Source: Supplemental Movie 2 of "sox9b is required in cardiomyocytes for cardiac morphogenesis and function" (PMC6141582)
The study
The authors made a truncated, dominant-negative form of the transcription factor Sox9b (dnsox9b), used Gal4/UAS to express it only in heart muscle cells, and compared heart shape and function with controls that express only the red fluorescent protein tRFP.

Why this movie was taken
It is listed as a control, a living larva at 72 hours post fertilization (hpf), genotype Tg(myl7:Gal4VP16;UAS:tRFP), to be compared with dnsox9b larvae of the same age and with a control at 48 hpf. It is a single brightfield view in grey levels at 20x; no fluorescent marker is shown. Red text labels name the ventricle and the atrium. No clock or scale bar is visible in the frames supplied, and the frame interval is not stated.

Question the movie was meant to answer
How do the two labelled chambers look and move, and how does blood move through them, in a larva of this age?

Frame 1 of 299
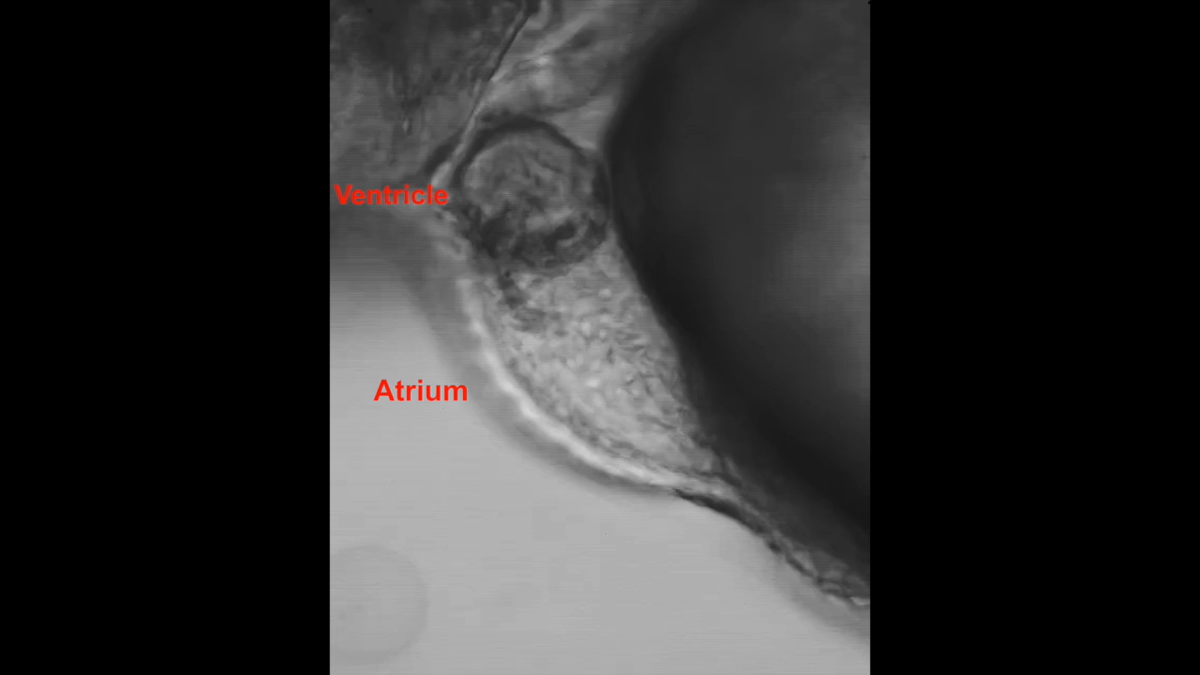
The zebrafish larval heart is a two-chambered pump. Blood collects in the sinus venosus over the yolk, enters the thin-walled atrium, crosses the atrioventricular canal into the thicker ventricle, and leaves through the outflow tract toward the gills and head. In zebrafish generally, a pacemaker at the venous inflow starts each wave of contraction, which pauses at the canal so that the atrium empties before the ventricle contracts. By 72 hpf the tube has normally looped, and the canal cushions are being remodelled into valve leaflets that limit backflow. The movie should give the control pattern of filling, emptying and flow against which loss of Sox9 function in heart muscle cells can be judged; the tRFP they carry is not imaged here.

At this moment the atrium is full: closely packed grains, most likely nucleated red blood cells, occupy it from the ventricle to its tapered venous end between yolk and body wall. The ventricle is smaller and rounded, with a dark rim of muscle. The dark material at its atrial side is probably dense blood or folded wall near the canal. This fits late atrial filling, perhaps with the ventricle contracted, but one frame cannot establish the phase, flow direction or valve state.

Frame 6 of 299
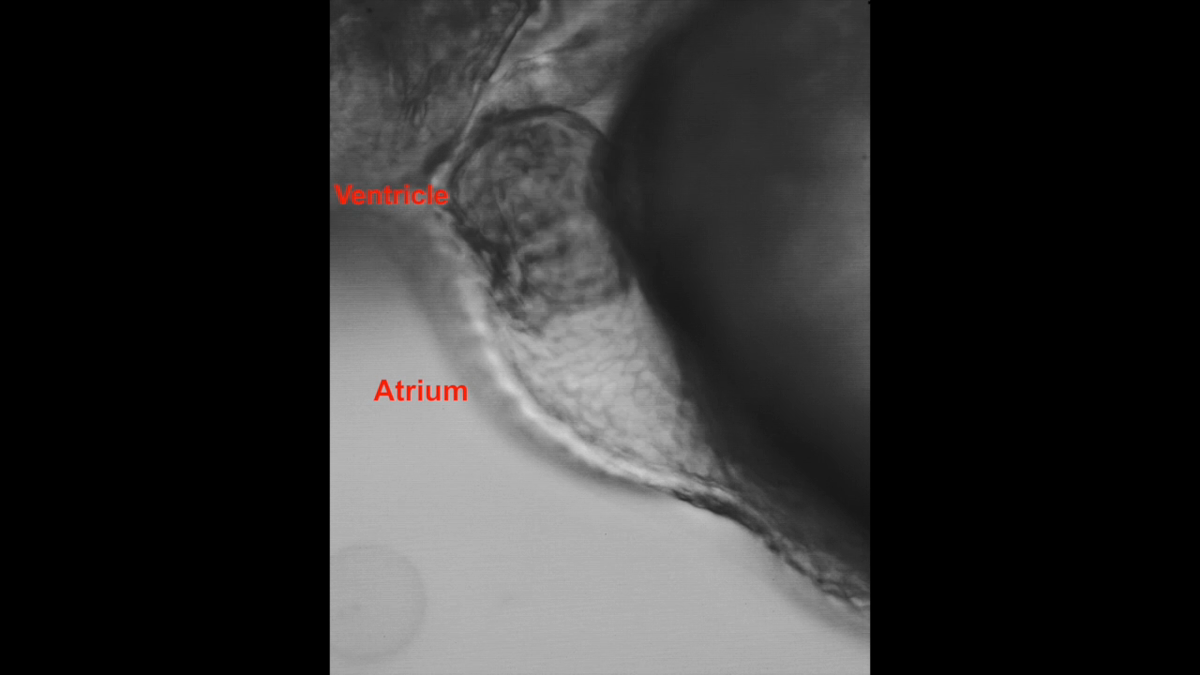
The atrium contracts as the ventricle relaxes and fills. The ventricle barely changes through frame 3, while the atrium's venous end is already drawing in and its blood cells begin to smear. The ventricle then swells quickly: its outer wall springs headward and is almost fully out by frame 5, and its atrial border follows, covering about three quarters of its advance by frame 6. No single cell can be followed across the atrioventricular canal, and no valve leaflet can be resolved.

This strengthens the earlier suggestion that the ventricle began contracted. The dark band at its atrial side spreads out as the chamber expands, so it was probably bunched wall or compressed contents.

In larval zebrafish, atrial contraction drives much of ventricular filling, and here the atrium visibly takes part. The pale outer margin is body wall and hardly moves, but the layer just inside it, most likely atrial wall, pulls inward, and the yolk side also narrows. Because the venous end moves first, this is more likely active atrial contraction than passive collapse. Ventricular relaxation probably adds to the transfer, and overlap of the chambers may exaggerate the atrium's shortening.

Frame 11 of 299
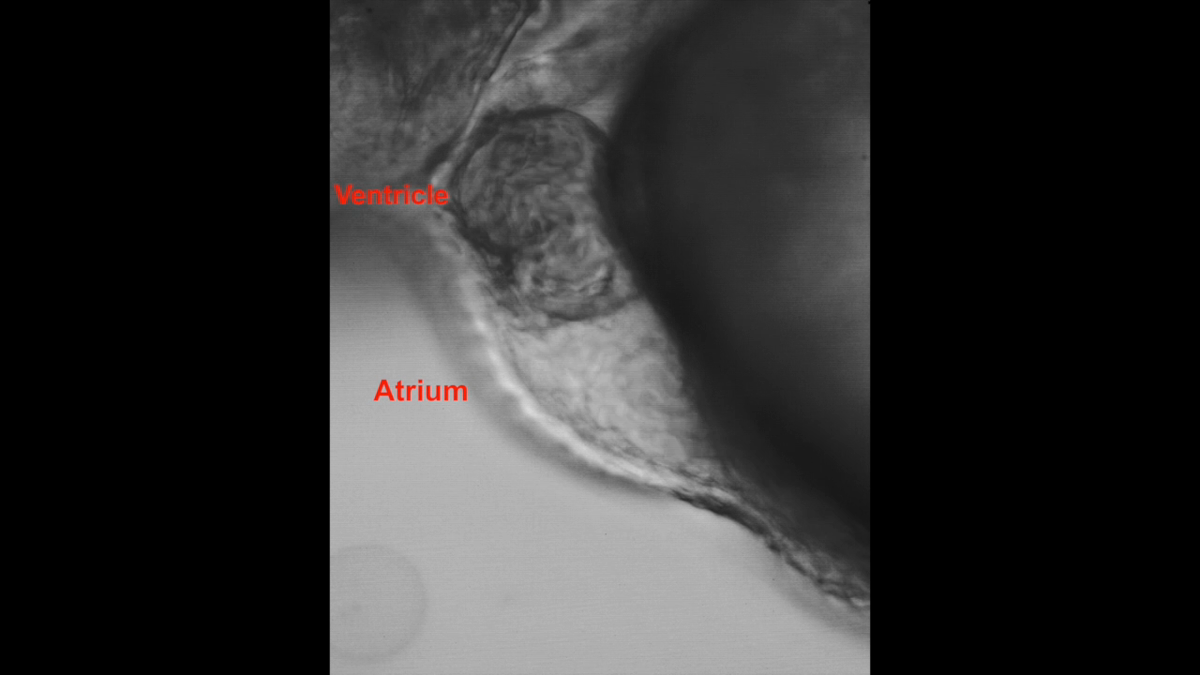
The ventricle finishes filling and is largest around frame 9, probably end-diastole, while the atrium completes its squeeze. The ventricle's atrial border advances a little further at first, then stays almost still, while the headward wall barely moves. Expansion was therefore fast and then levelled off, as expected when a relaxed chamber approaches its limit or when inflow tapers.

Inside the ventricle, the blood cells keep rearranging after the outline has settled, so blood is still mixing or swirling; this does not reveal net flow across the canal. Along the atrial side, a smooth dark rim becomes distinct from the grainy blood. This is most likely muscle wall seen edge-on, and its apparent thickening could mark the first tension of contraction, though a shift in focus or overlap is also possible. By frame 11 the ventricle has hardly begun to shrink.

The atrium loses its sharp, packed-cell pattern and looks slightly brighter. Inside the nearly fixed body wall, its own wall is furthest in at about frame 10, by roughly a fifth of the chamber's width on that side; the yolk side moves less and peaks slightly earlier. The atrium thus seems to keep pushing blood forward until the ventricle is full, though many cells remain in it.

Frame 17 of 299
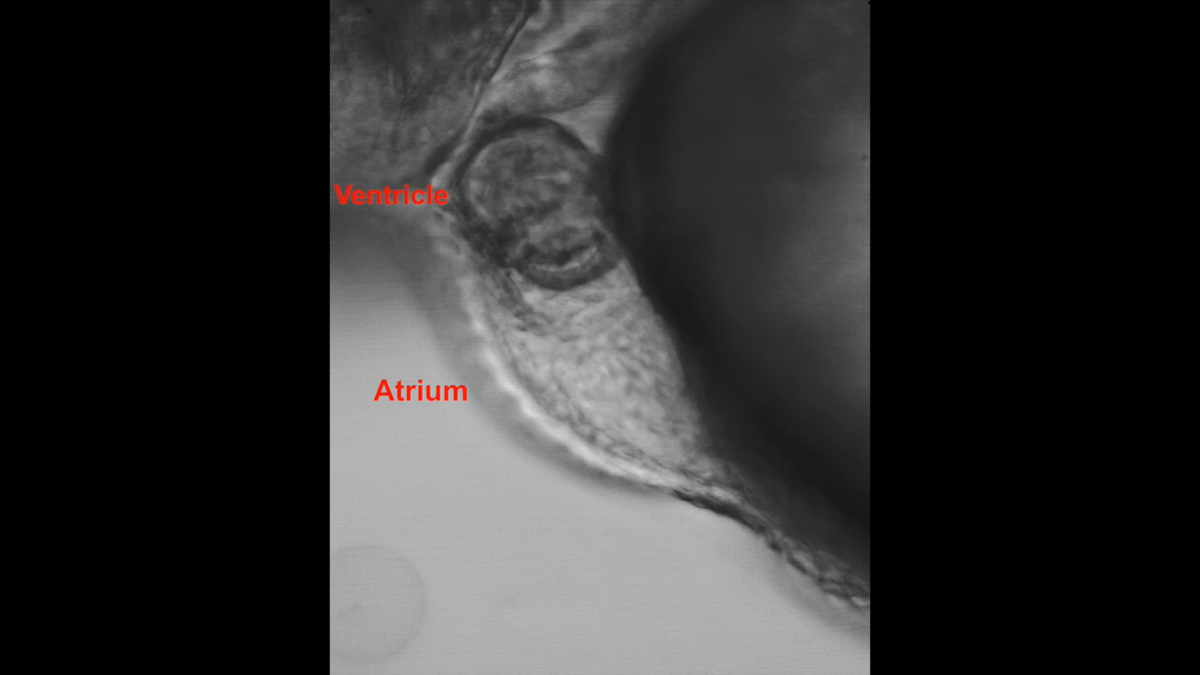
The ventricle is now contracting, and the atrium is relaxing and refilling behind it. The ventricle's atrial border draws steadily headward throughout, its headward wall pulls in at about the same time but by less, and the muscle rim becomes thicker and darker. Muscle cells shorten at nearly constant volume, so the wall thickens as it closes around the blood. Near the atrial side, the irregular blood-filled space flattens to a narrow bright slit, probably lumen squeezed between opposing walls. This supports reading the smooth rim as muscle near the start of contraction, and the initial dark band as bunched wall.

The shrinking ventricle must be expelling blood, presumably into the outflow tract, though neither ejection nor the valve is visible. The atrium lengthens into the vacated space, and its wall moves back out toward the body wall, most of the way by frame 16, so the chamber is widening as well as lengthening. Its streaked contents become grainier, suggesting slower, more packed blood cells. Venous inflow, perhaps aided by suction from the retreating ventricle, is the likeliest source; some backflow through the canal cannot be excluded.

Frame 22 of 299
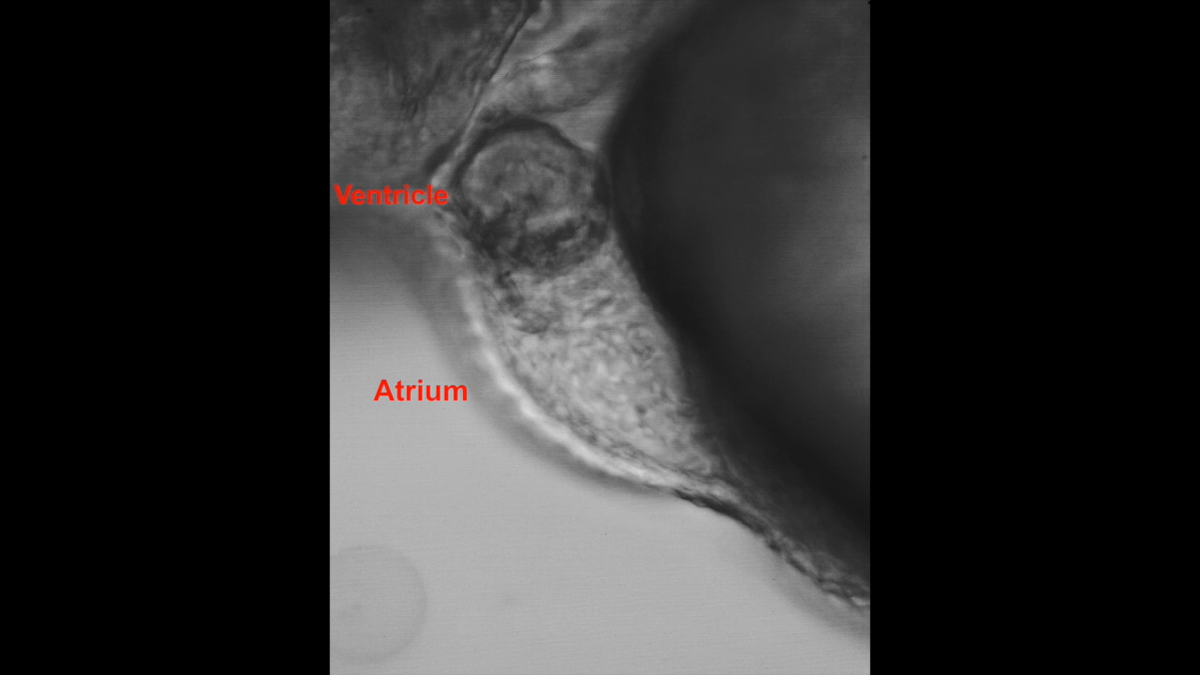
The ventricle is still in systole and is probably approaching its smallest size. Its atrial border keeps creeping headward in small, fairly even steps while the headward wall completes a smaller inward movement, so most of the visible shortening is on the atrial side. The bright slit there breaks into fragments, and the smooth rim crumples into a broad, irregular dark band. This fits inner wall surfaces folding together as the muscle shortens, and resembles the bunched wall at the start of the movie. The grainy interior headward of the band remains broad, so some blood is probably left behind, although overlying wall could look similar.

The atrium keeps lengthening into the vacated space, and its blood cells become coarser and more distinct near the ventricle. Those that can be followed drift headward behind the retreating ventricle, which fits venous blood entering, making this the ventricle-emptying, atrium-filling half of the cycle. No clear stream from ventricle to atrium appears, but the canal is too obscured to judge valve closure.

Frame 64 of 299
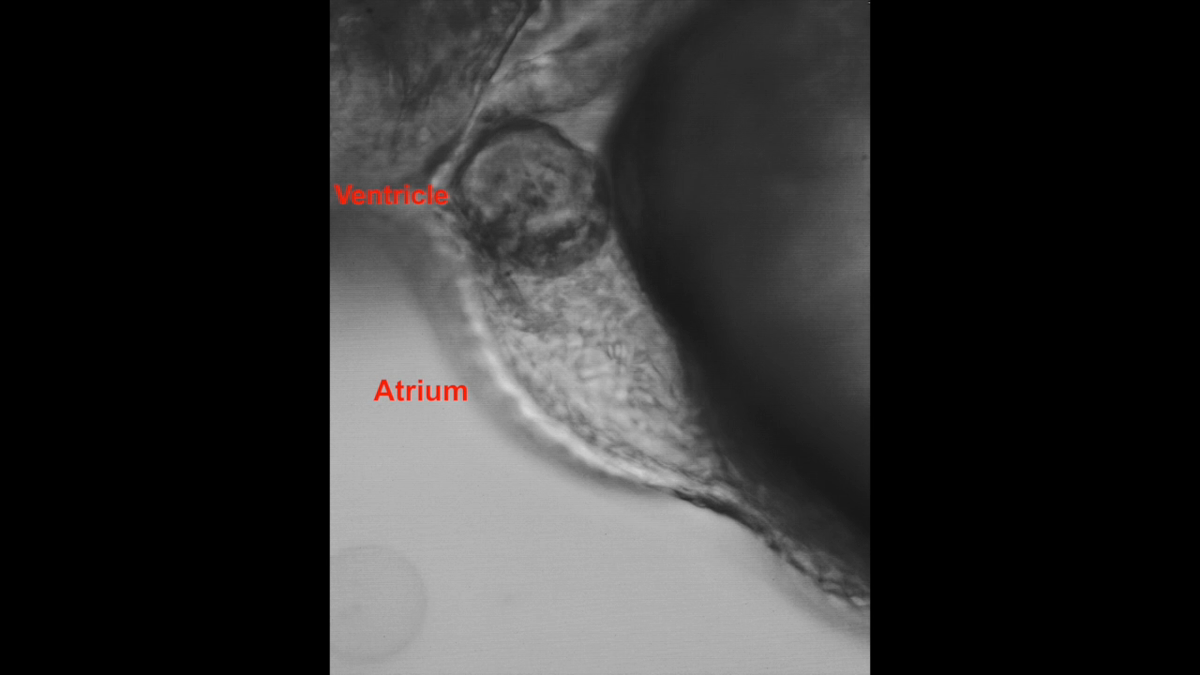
The heart is beating steadily: about two cycles on, it has returned to almost the same end-systolic state, with a small ventricle, crumpled dark wall on its atrial side and a long, cell-packed atrium. Neither chamber shows progressive dilation or a loss of stroke.

The ventricle fills in a short burst, pauses near full size, then shortens more gradually, as the first beat suggested. In both beats the atrium moves first: its venous end draws in about three or four frames before the ventricle's outer wall springs out, and the wall along the body-wall side follows one or two frames later. This order points to a contraction running from the venous end toward the canal, which starts the transfer. Quick ventricular relaxation could also draw blood in.

During systole, the ventricle's atrial-side lobe closes to a slit within thickened muscle, while its headward part stays grainy. Blood is probably squeezed toward the outflow, with some remaining. A dark finger of tissue beside the body wall persists as the ventricle expands past it; it may be the canal region, but valve leaflets and backflow remain unresolved.

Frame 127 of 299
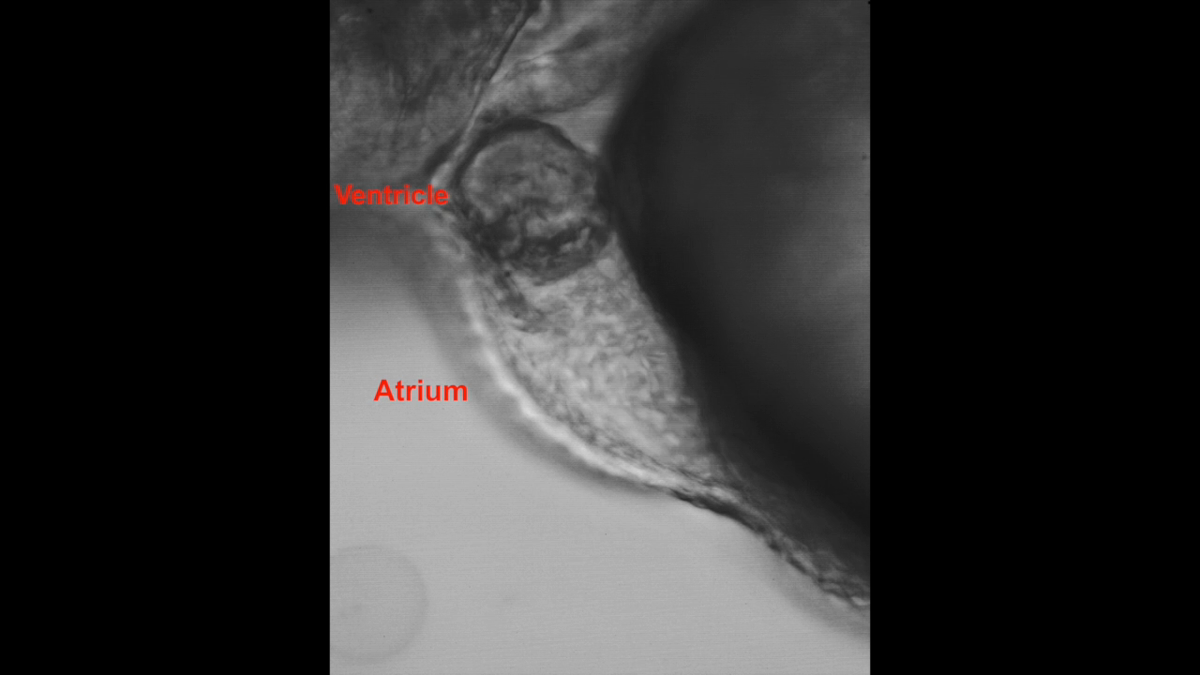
The heart keeps a regular rhythm and the same end-systolic state: about three beats on, the ventricle is again small, with a folded, dark atrial side, and the atrium is again long and packed with blood cells. Each beat still takes about 21 frames, so there is no sign of arrhythmia or progressive dilation. The ventricle is slightly longer than before, which fits a small difference in phase. Without a frame interval, this gives regularity but not heart rate.

Within the latest beat, the atrium's venous end draws in and its cells streak before the ventricle's main expansion, again favouring an atrial contribution to filling. The ventricle then fills in only a few frames and takes longer to shorten. Its atrial border and headward wall start inward together, within about a frame, although the border travels farther and the atrial-side lobe closes more completely. The outline therefore does not show contraction spreading from canal to outflow; a wave faster than one frame, or hidden by chamber rotation, would be missed. The finger of tissue beside the body wall reappears as the ventricle retreats, so it is probably attached near the canal, but valve competence remains untested.

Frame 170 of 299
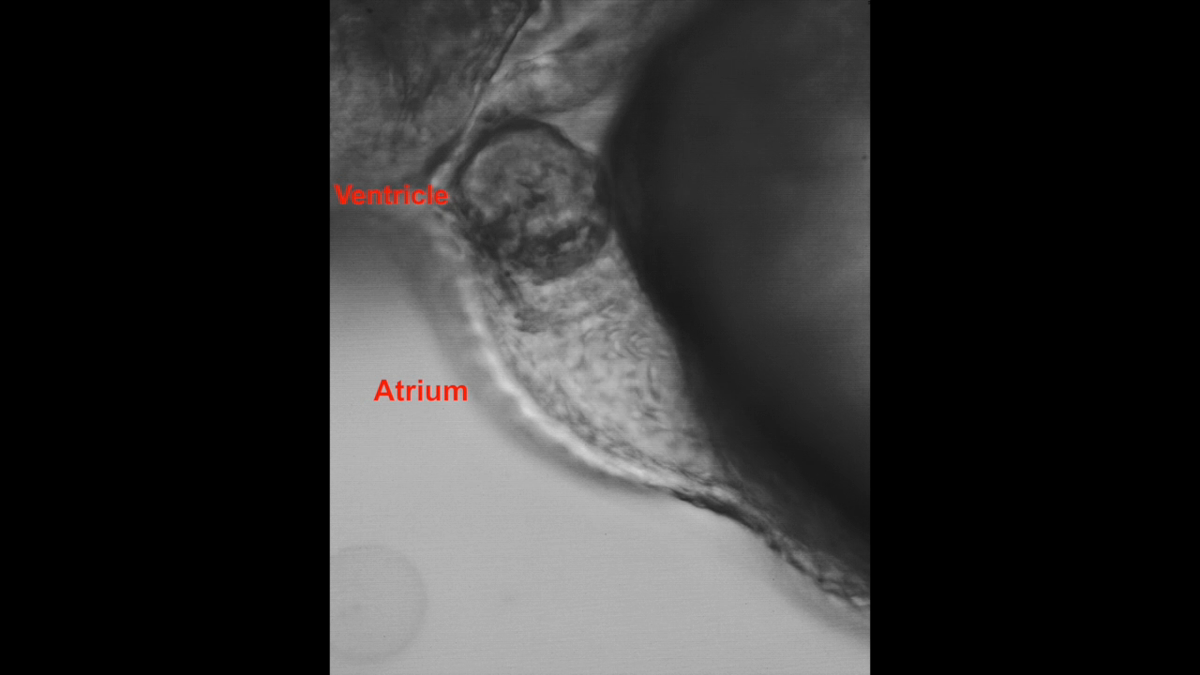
The heart keeps pumping without visible change: about two beats on, the ventricle is again small and folded on its atrial side, and the atrium is again long and full of blood cells. The match after 43 frames supports a steady rhythm of about 21 frames per beat, and the ventricle's return to the same end-systolic size argues against fatigue or progressive dilation.

The latest beat again shows the atrium acting first. Its venous end draws in at about frame 150 and the wall along the body-wall side by frame 152, while the ventricle's outer wall does not spring out until frame 153. The atrium is therefore probably already pushing blood toward the canal when the ventricle opens out.

Once the ventricle is full, the atrium looks slightly brighter and less grainy. Curved streaks appear there as the ventricle begins to shorten and the atrial wall moves back out, then distinct cells return, as expected if incoming venous blood swirls and settles. Backflow could contribute, but no stream from the ventricle is visible.

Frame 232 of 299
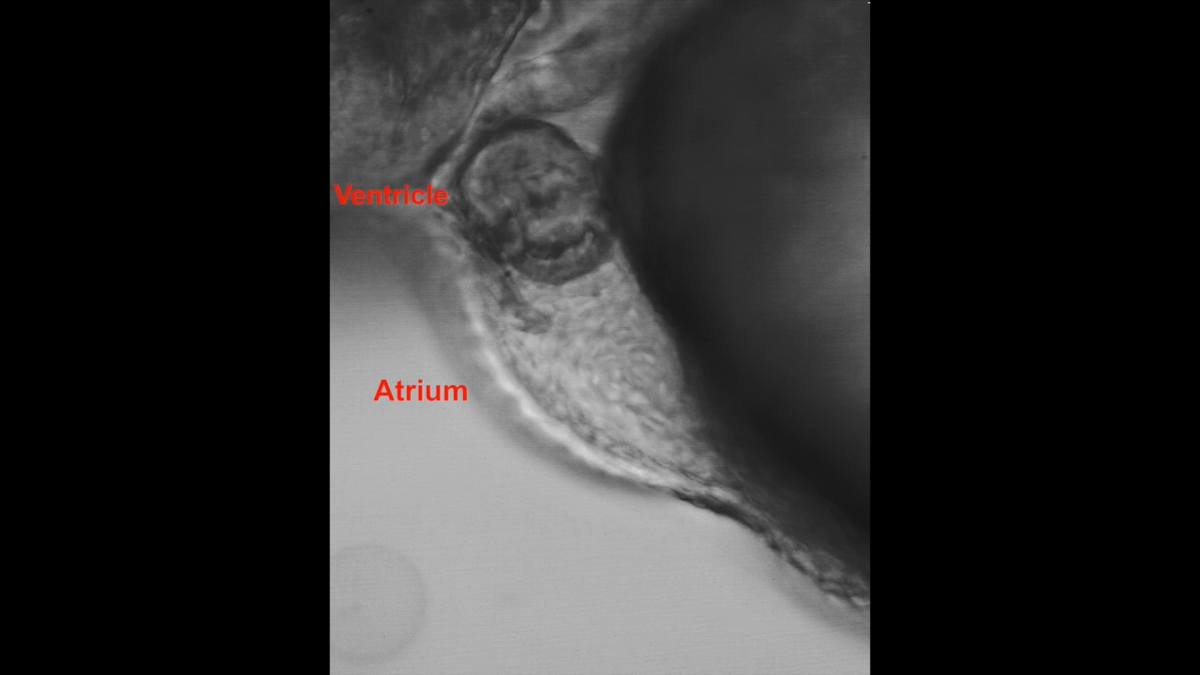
The heart holds its rhythm and working range: about three beats on, the ventricle is again near end-systole, with its lumen a broken slit in thickened muscle, and the atrium is again long and filled with blood cells. The ventricle's slightly greater length is what about two frames of phase difference would produce, so it does not suggest weaker emptying.

The latest beat adds only weak evidence for blood transfer. The ventricle's headward part is grainy before it fills, turns smooth only during the fastest expansion (frames 217 and 218), and is grainy again and slightly darker at full size, while the atrium turns slightly brighter and less grainy. The brief smoothing is mostly motion blur. The opposite brightness changes fit blood cells moving from one chamber to the other, though changing chamber thickness could do the same. The headward grains blur again while the ventricle shortens and return as it slows, so they do not report ejection.

The atrial-side lobe reopens and again closes to a slit during contraction, so its muscle squeezes consistently. Valve closure and backflow remain unresolved.

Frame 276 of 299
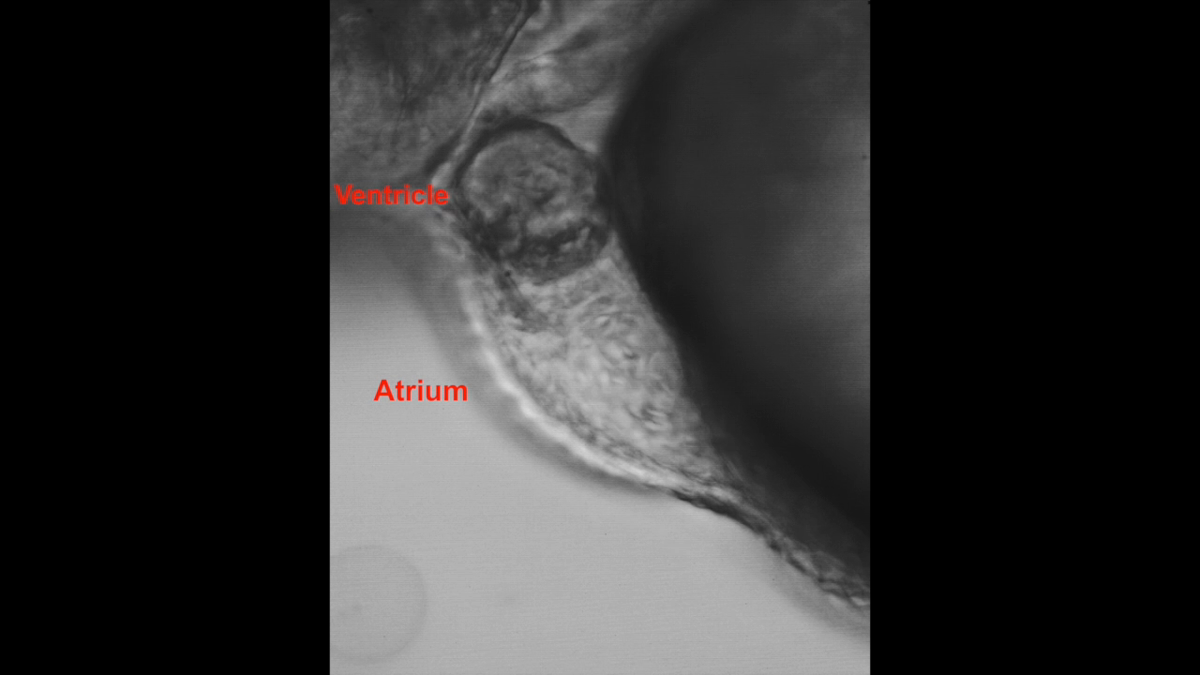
The heart is still beating with the same rhythm and stroke. About two beats on, the ventricle is again in late systole and the atrium is long and packed with blood cells. The ventricle is slightly shorter and its slit more broken than before, but it matches its own state one 21-frame cycle earlier, so this is a later phase rather than stronger emptying.

Within the latest beat, the ventricle fills in roughly five frames and shortens over more than ten, consistent with rapid inflow into relaxed muscle followed by sustained contraction. The body wall around the atrium stays almost still, but the atrium's own wall just inside it draws in as the ventricle fills and moves back out as the ventricle shortens. The two chambers therefore trade volume within a nearly fixed outline: the atrium squeezes blood forward, and the retreating ventricle probably helps draw venous blood in, though overlap may exaggerate the exchange. A crease separates the ventricle's two parts as it fills and is still there as it shortens, so it is probably folded wall; valve leaflets and backflow remain unresolved.

